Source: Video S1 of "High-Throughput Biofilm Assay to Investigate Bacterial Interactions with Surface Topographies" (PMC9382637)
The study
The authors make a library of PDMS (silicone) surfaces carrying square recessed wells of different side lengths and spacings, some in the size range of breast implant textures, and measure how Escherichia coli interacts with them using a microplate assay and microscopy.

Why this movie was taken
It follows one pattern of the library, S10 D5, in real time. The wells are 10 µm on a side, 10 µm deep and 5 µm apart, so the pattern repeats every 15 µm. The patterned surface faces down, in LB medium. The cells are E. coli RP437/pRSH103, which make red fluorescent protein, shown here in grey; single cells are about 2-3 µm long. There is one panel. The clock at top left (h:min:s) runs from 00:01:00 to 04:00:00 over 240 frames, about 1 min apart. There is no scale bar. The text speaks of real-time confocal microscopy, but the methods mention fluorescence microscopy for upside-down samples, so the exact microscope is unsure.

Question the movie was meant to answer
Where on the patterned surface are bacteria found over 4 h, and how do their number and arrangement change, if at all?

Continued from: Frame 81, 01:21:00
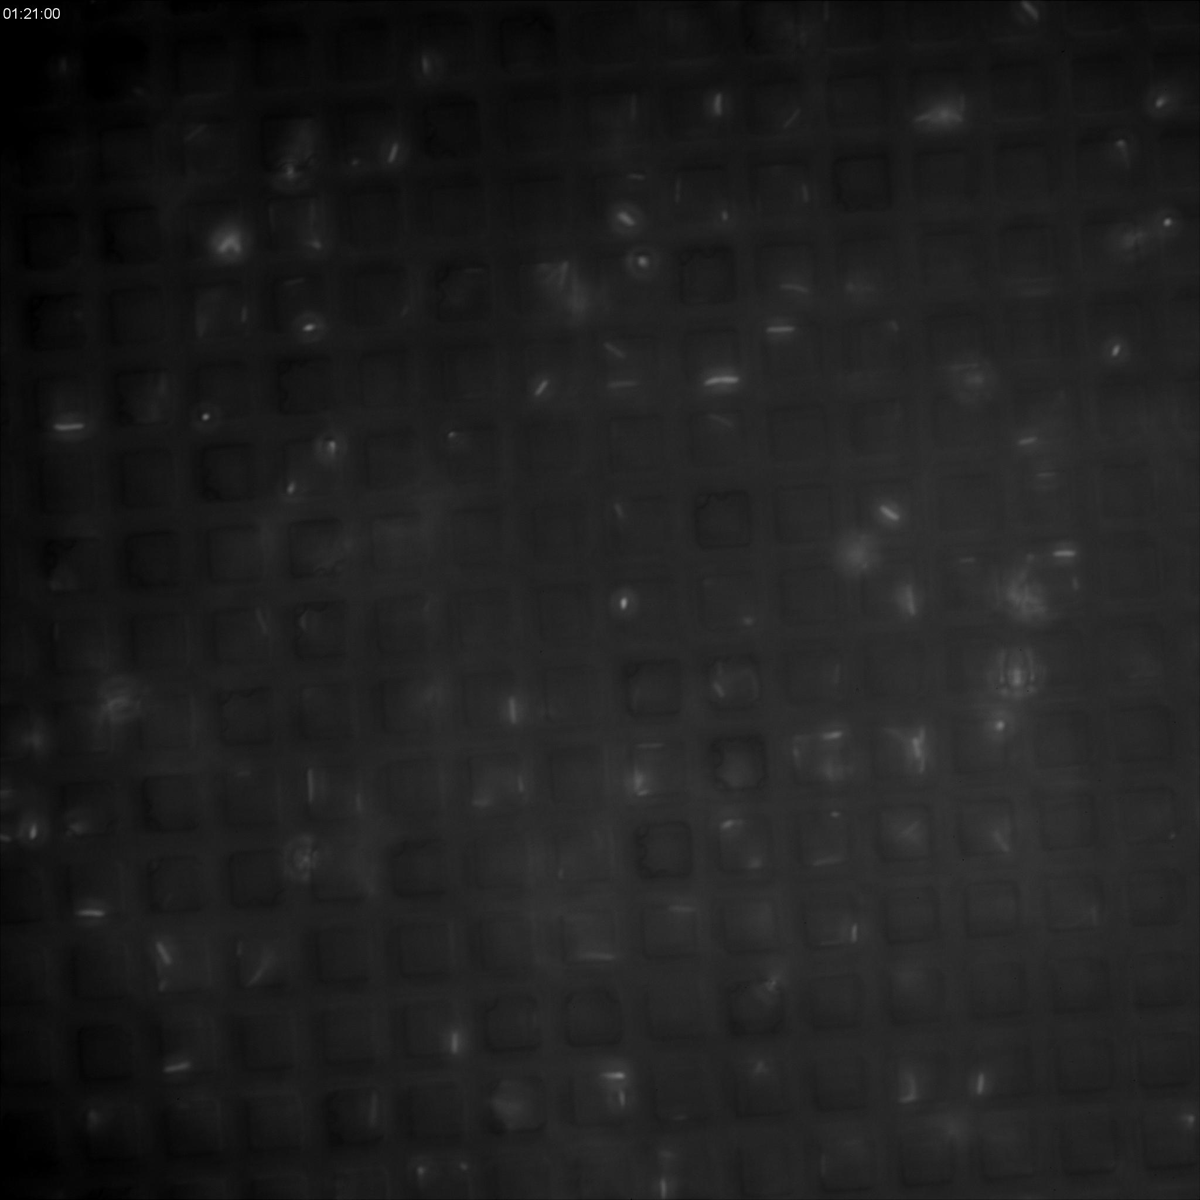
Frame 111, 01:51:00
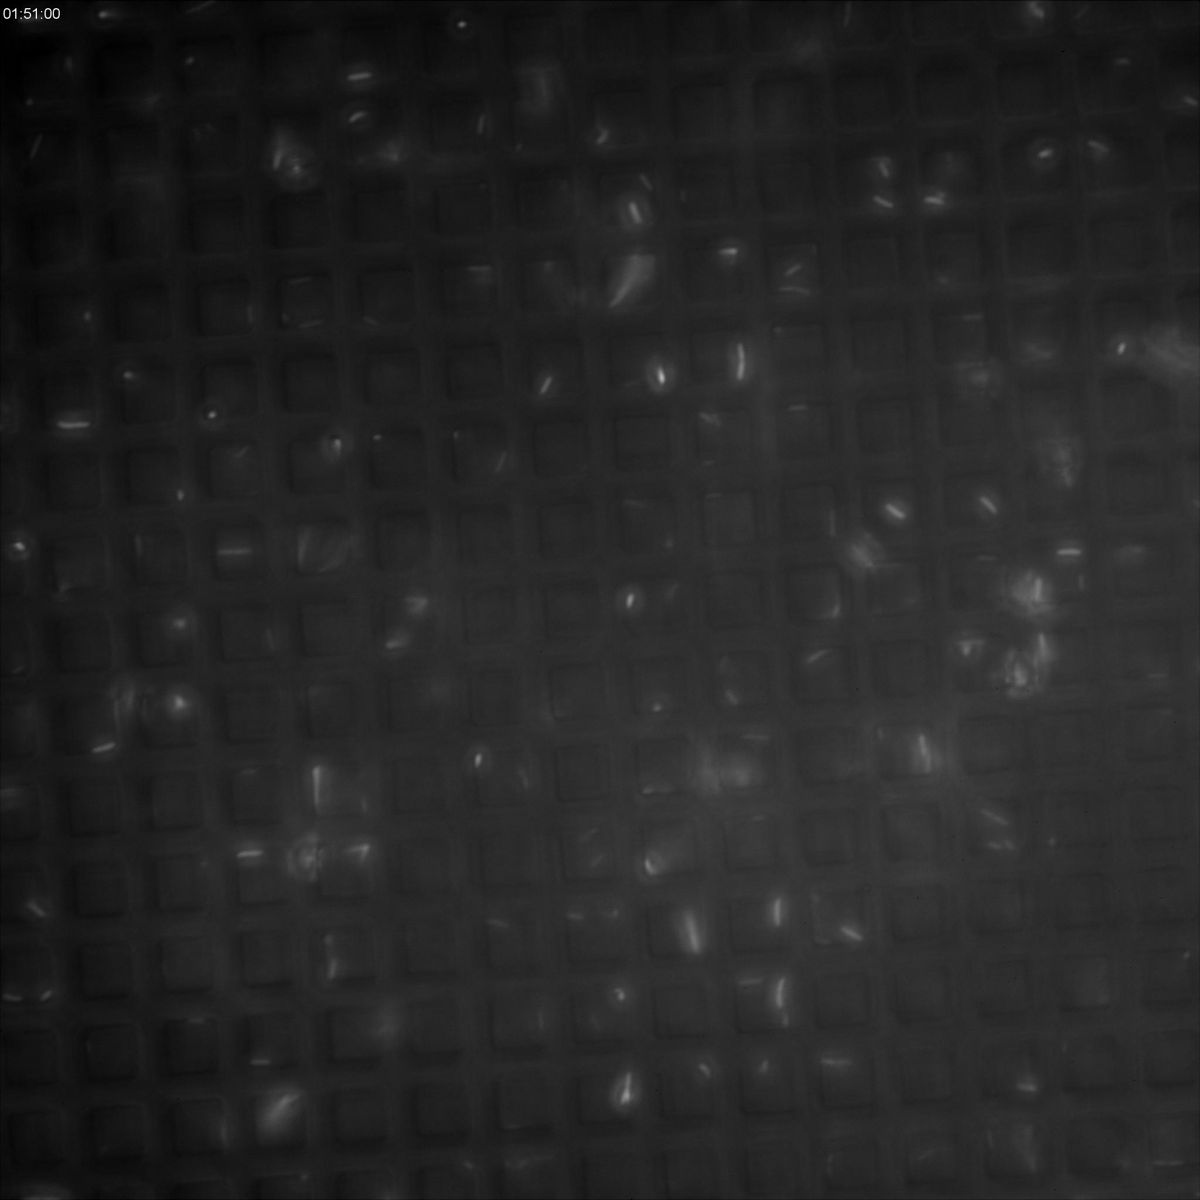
The wells are filling with lasting recruits while brief visitors still come and go. Some forty cells that settle after 81 min are still held at 111 min, more than four in five of them inside wells, and over a dozen older residents keep their sites for the full 30 min. The last broad dark well margins disappear in much of the pattern by about 90 to 100 min, so most wells are probably now open to swimmers.

A cell that joins the brightest resident by 86 min is still beside it at 111 min, and an upright rod marks the neighbouring hazy object from 96 min. Both hazy objects are ridge residents that were sharp before the focus moved, so haze here does not mean a cluster. By contrast, a second cell beside another diagonal resident at 106 min is gone at 111 min, so nearness alone does not secure attachment.

One long rod lies along a well wall until 91 min, is tilted from 92 to 98 min, then lies along the adjoining wall from 99 min. It probably pivoted around the corner, which weakens my 79 min idea that lying flat prevents pivoting. It is about 6 µm long and could be preparing to divide, but no resident has clearly split.

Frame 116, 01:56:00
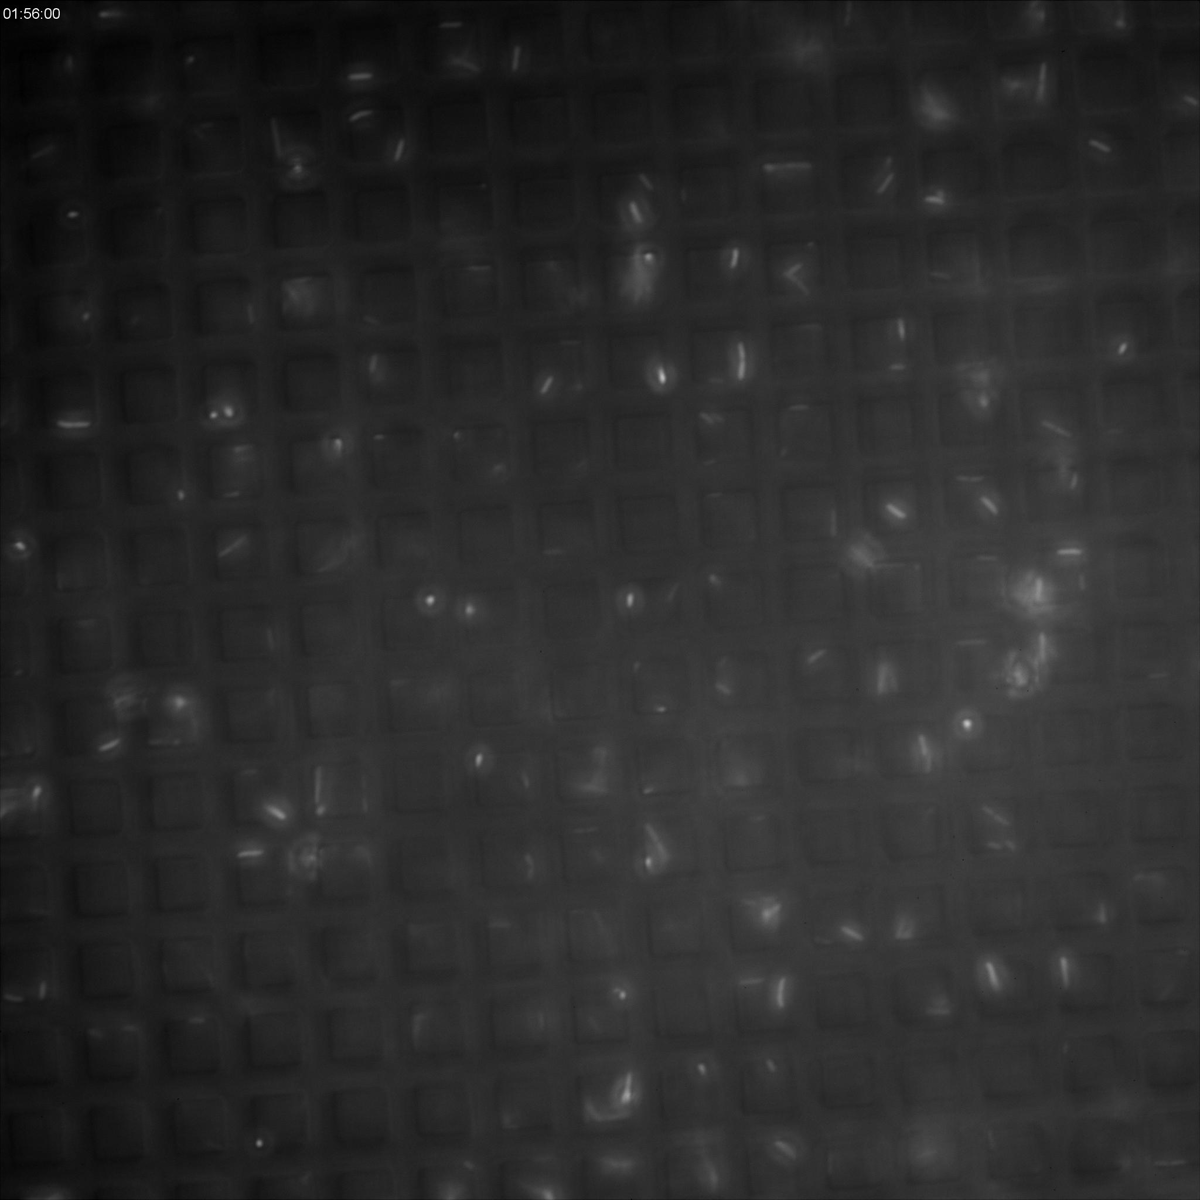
Many attached cells are still held at only part of the body, so they turn in place while a firmer core stays put. More than a dozen residents, including two diagonal rods and several well-edge rods, keep site and angle throughout. Others hold their site but not their angle: one rod swings by about a right angle at 112 min and stays there, and another turns from horizontal to diagonal by 114 min. A blurred rod changes tilt repeatedly, then is gone by 115 min, as expected if one end was tethered, perhaps off the main plane.

Recruitment continues. A second spot appears about 2 µm from a resident by 113 min and persists, probably a newcomer, though division is possible. A round cell also holds from 113 min, a diagonal rod from 114 min.

The upright rod in the hazy group disappears at 113–114 min and reappears at 116 min, so my last note overstated its permanence. The haze persists without clear expansion, giving no evidence of microcolony growth.

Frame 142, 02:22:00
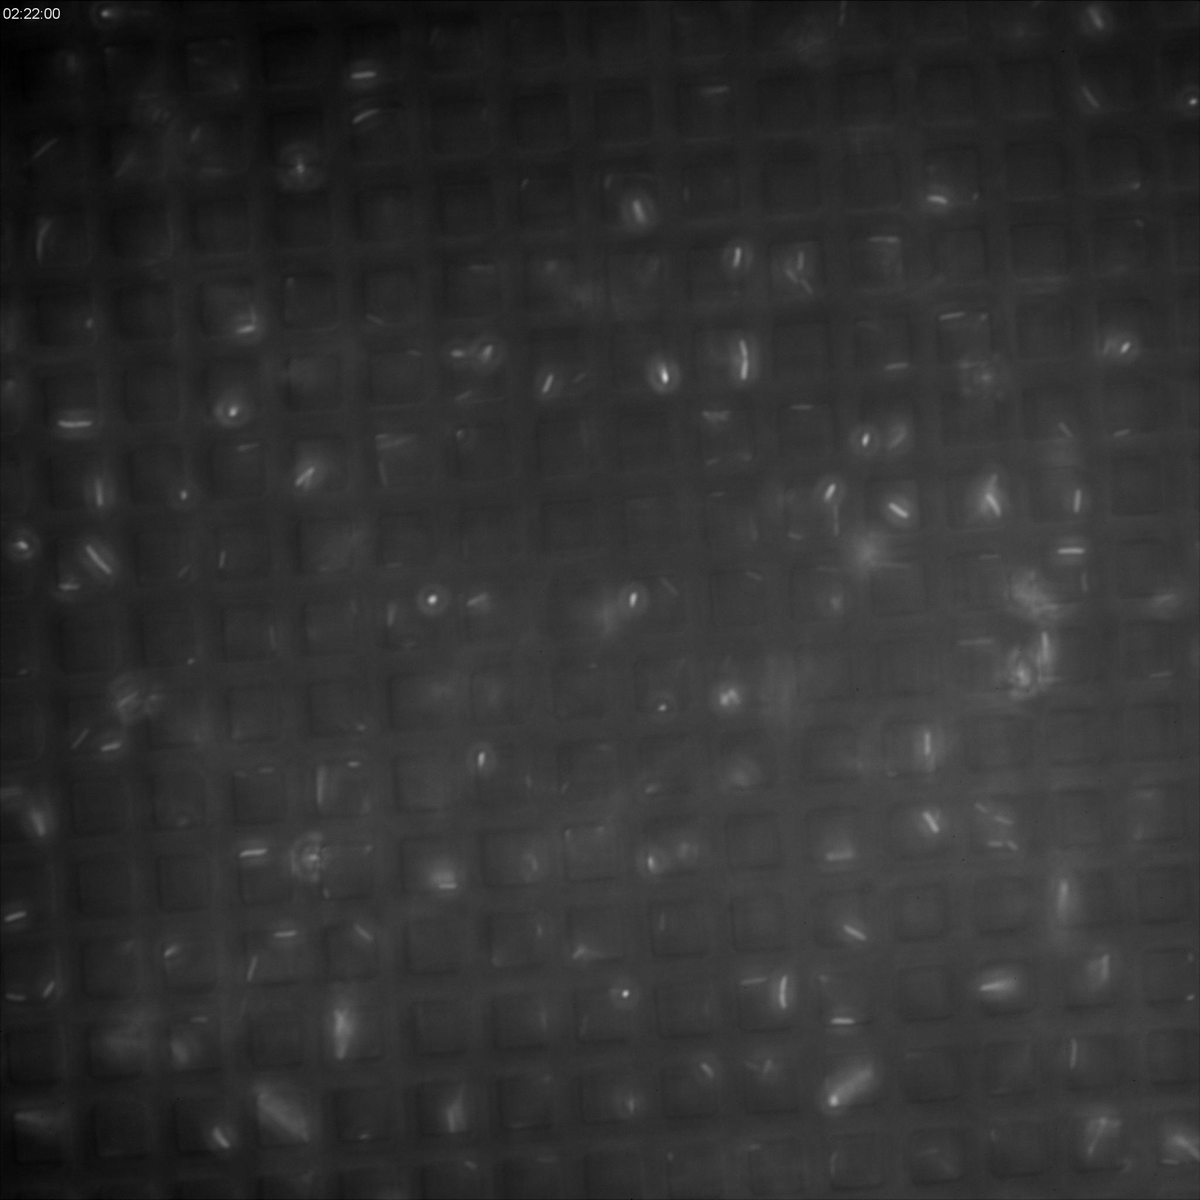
The attached population is still adding recruits, mostly inside the wells, while many holds remain flexible. Dozens of residents keep their sites through 142 min, and more than thirty newcomers are held to the end, about six in seven within well outlines. A rod present by 120 min, another settled against a lower well wall by 129 min, and a diagonal one inside a well from 138 min all remain. The second swings from diagonal to horizontal, along its wall.

One resident shows partial tethering especially well: at the same site it is an upright rod, then a bright spot at 120 min, upright again at 125 min, a spot at 129 min, then a blur, and finally a nearly horizontal rod. One anchored end would let it stand and tip over, although replacement between frames is possible. Its upright neighbour is gone by 125 min.

Firmly held rods also grow, but slowly: several isolated ones gain only about 0.2 to 0.3 µm over 26 min, too little to see by eye. The 6 to 7 µm rod that turned the corner now has a shallow dip in signal near its middle, a possible early constriction. The hazy residents do not spread, so recruitment still explains most of the gain.

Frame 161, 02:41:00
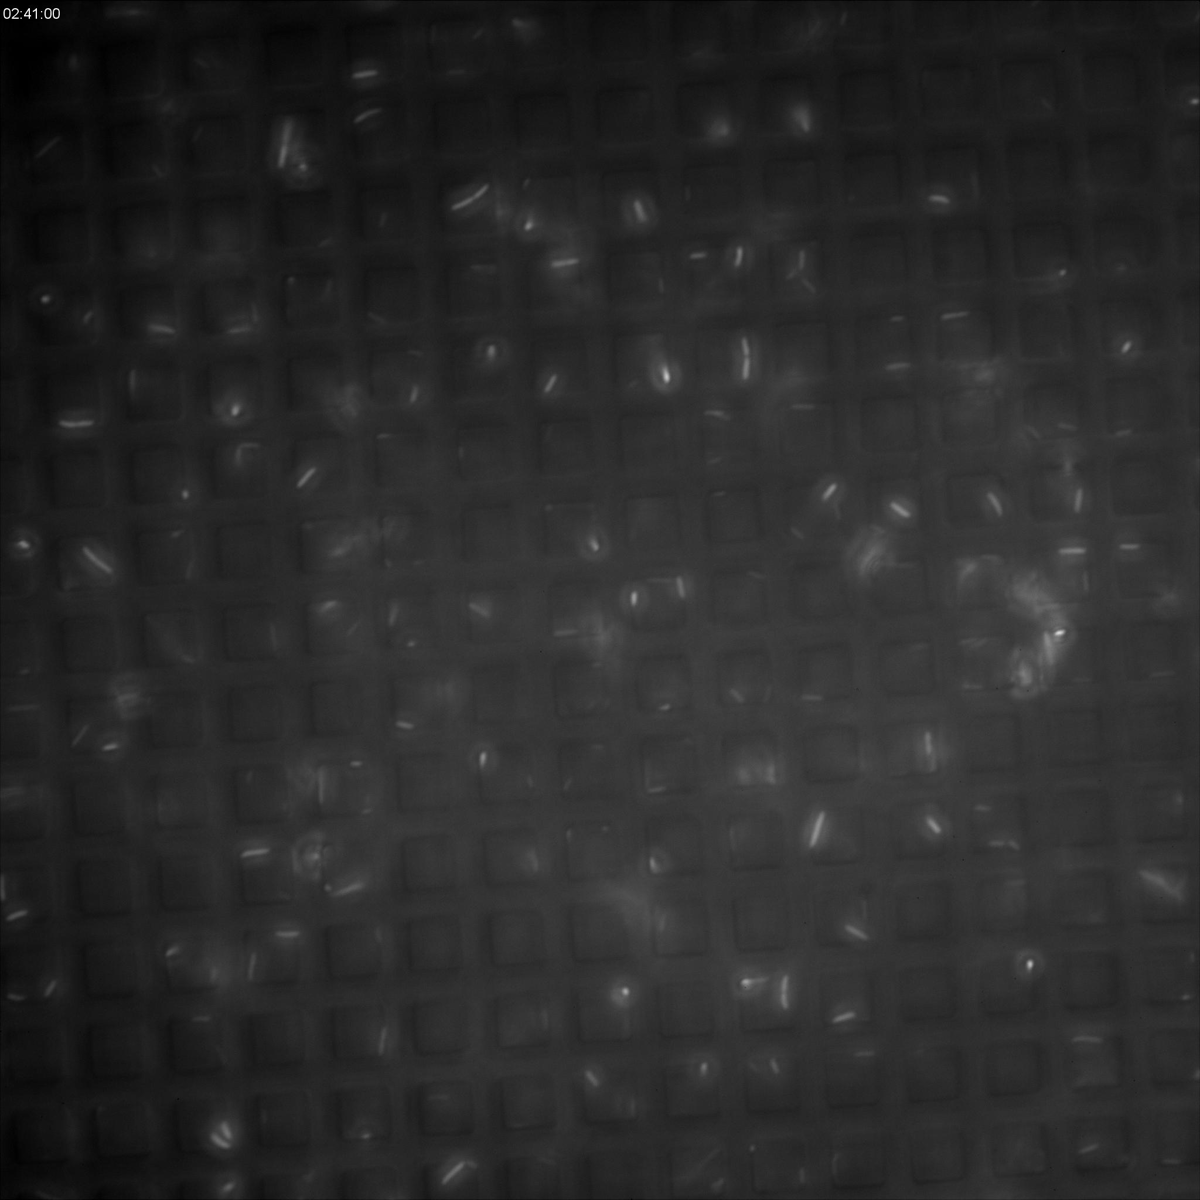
The attached population keeps accumulating lasting recruits, and one joins the bright hazy resident, while exchange continues elsewhere. By 145 min a bright tilted cell lies at the end of the upright rod there and remains through 161 min, forming a corner with it. Arrival is likely, though division inside the blur cannot be ruled out, and the surrounding haze has not clearly spread.

Another recruit is a short rod at a well edge at 151 min and a round spot from 155 min, as expected if it stood up on one anchored pole. A cell beside an attached upright rod by 155 min keeps changing angle. A rod more than 6 µm long appears in a well at 156 min, already full length, and holds.

Losses persist: a bright cell is gone by 145 min, and a round resident by 161 min. Some seventy older residents keep their sites. None has clearly split, but division seems to be starting slowly: the long rod that turned the corner reaches about 7 µm while its mid-cell dip deepens, and a flat rod elsewhere lengthens from about 3.6 to 4.8 µm since 122 min. Arrival still best explains the gain.

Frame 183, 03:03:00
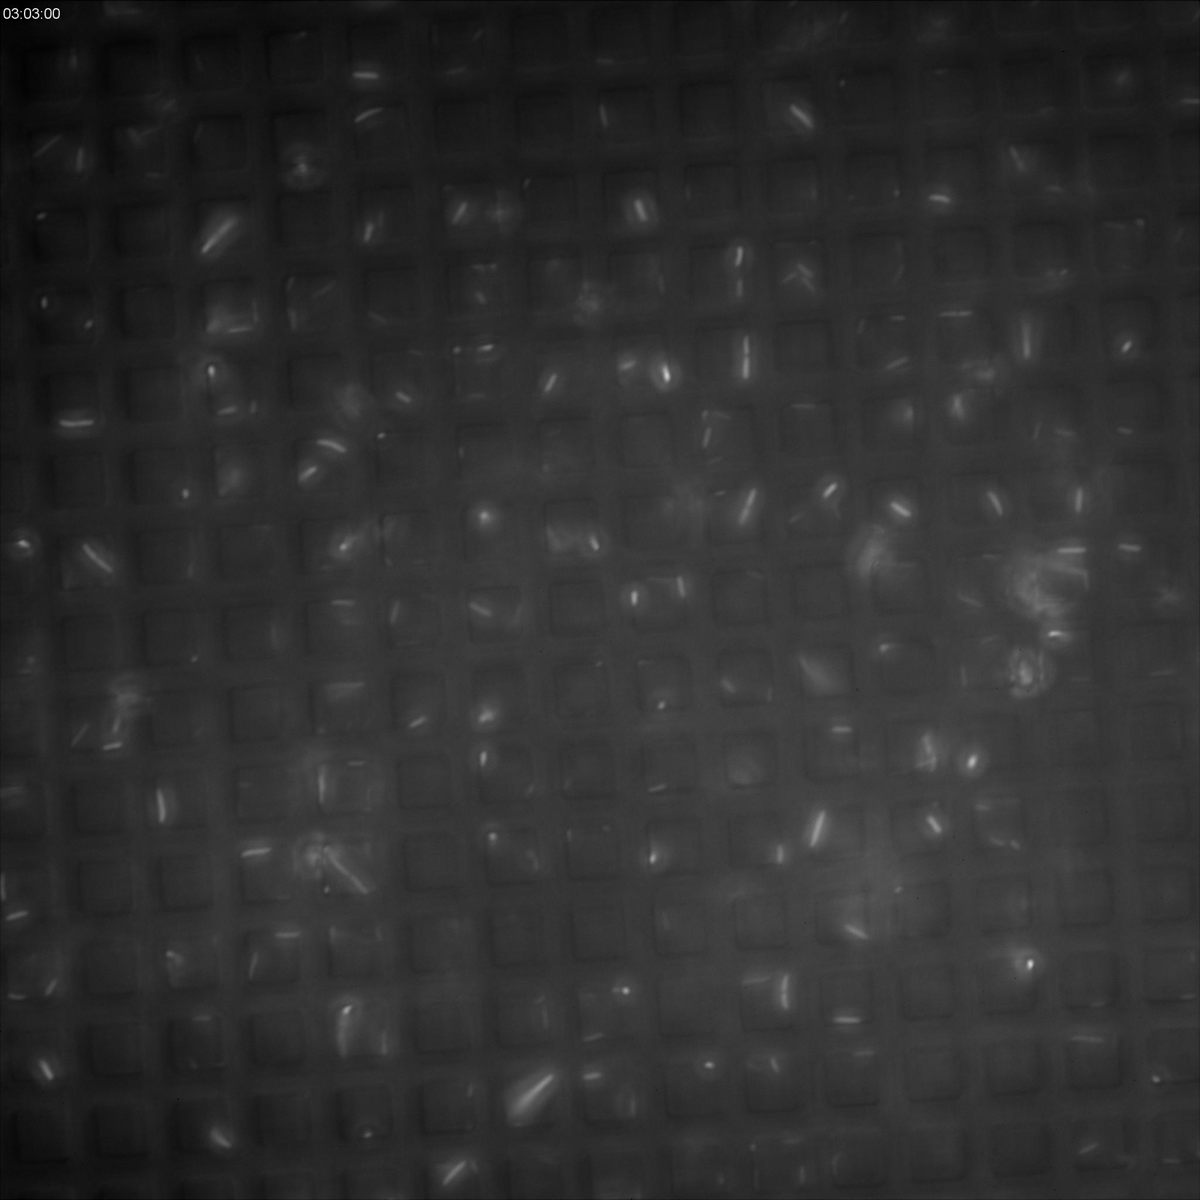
The attached population is still growing by recruitment, nine in ten lasting newcomers holding inside wells, while the older core holds. At 172 min a body about 10 µm long swings into a well and settles diagonally across it; from 173 min a gap near its middle shows that it is two cells in a chain, so it arrived already divided or nearly so. It stays through 183 min, turning only slightly. The ringed haze at its upper end is a single out-of-focus ridge resident held since the first minutes. Also from 172 min, a second rod persists beside a diagonal resident, and a cell at a well wall keeps its site while changing outline.

Holds still fail. The bright rod in an upper hazy pair is gone by 168 min, just as a bright cell appears about a well away, possibly the same cell relocated. That cell then stays nearby while pivoting.

The largest haze loses its clear upright rod, and its blur reaches toward a neighbouring well, which an out-of-focus moving cell could explain. Growth on the silicone continues slowly: one flat rod has lengthened to about 5.6 µm and gained a mid-cell notch, and the 7 µm upright rod keeps its constriction without separating.

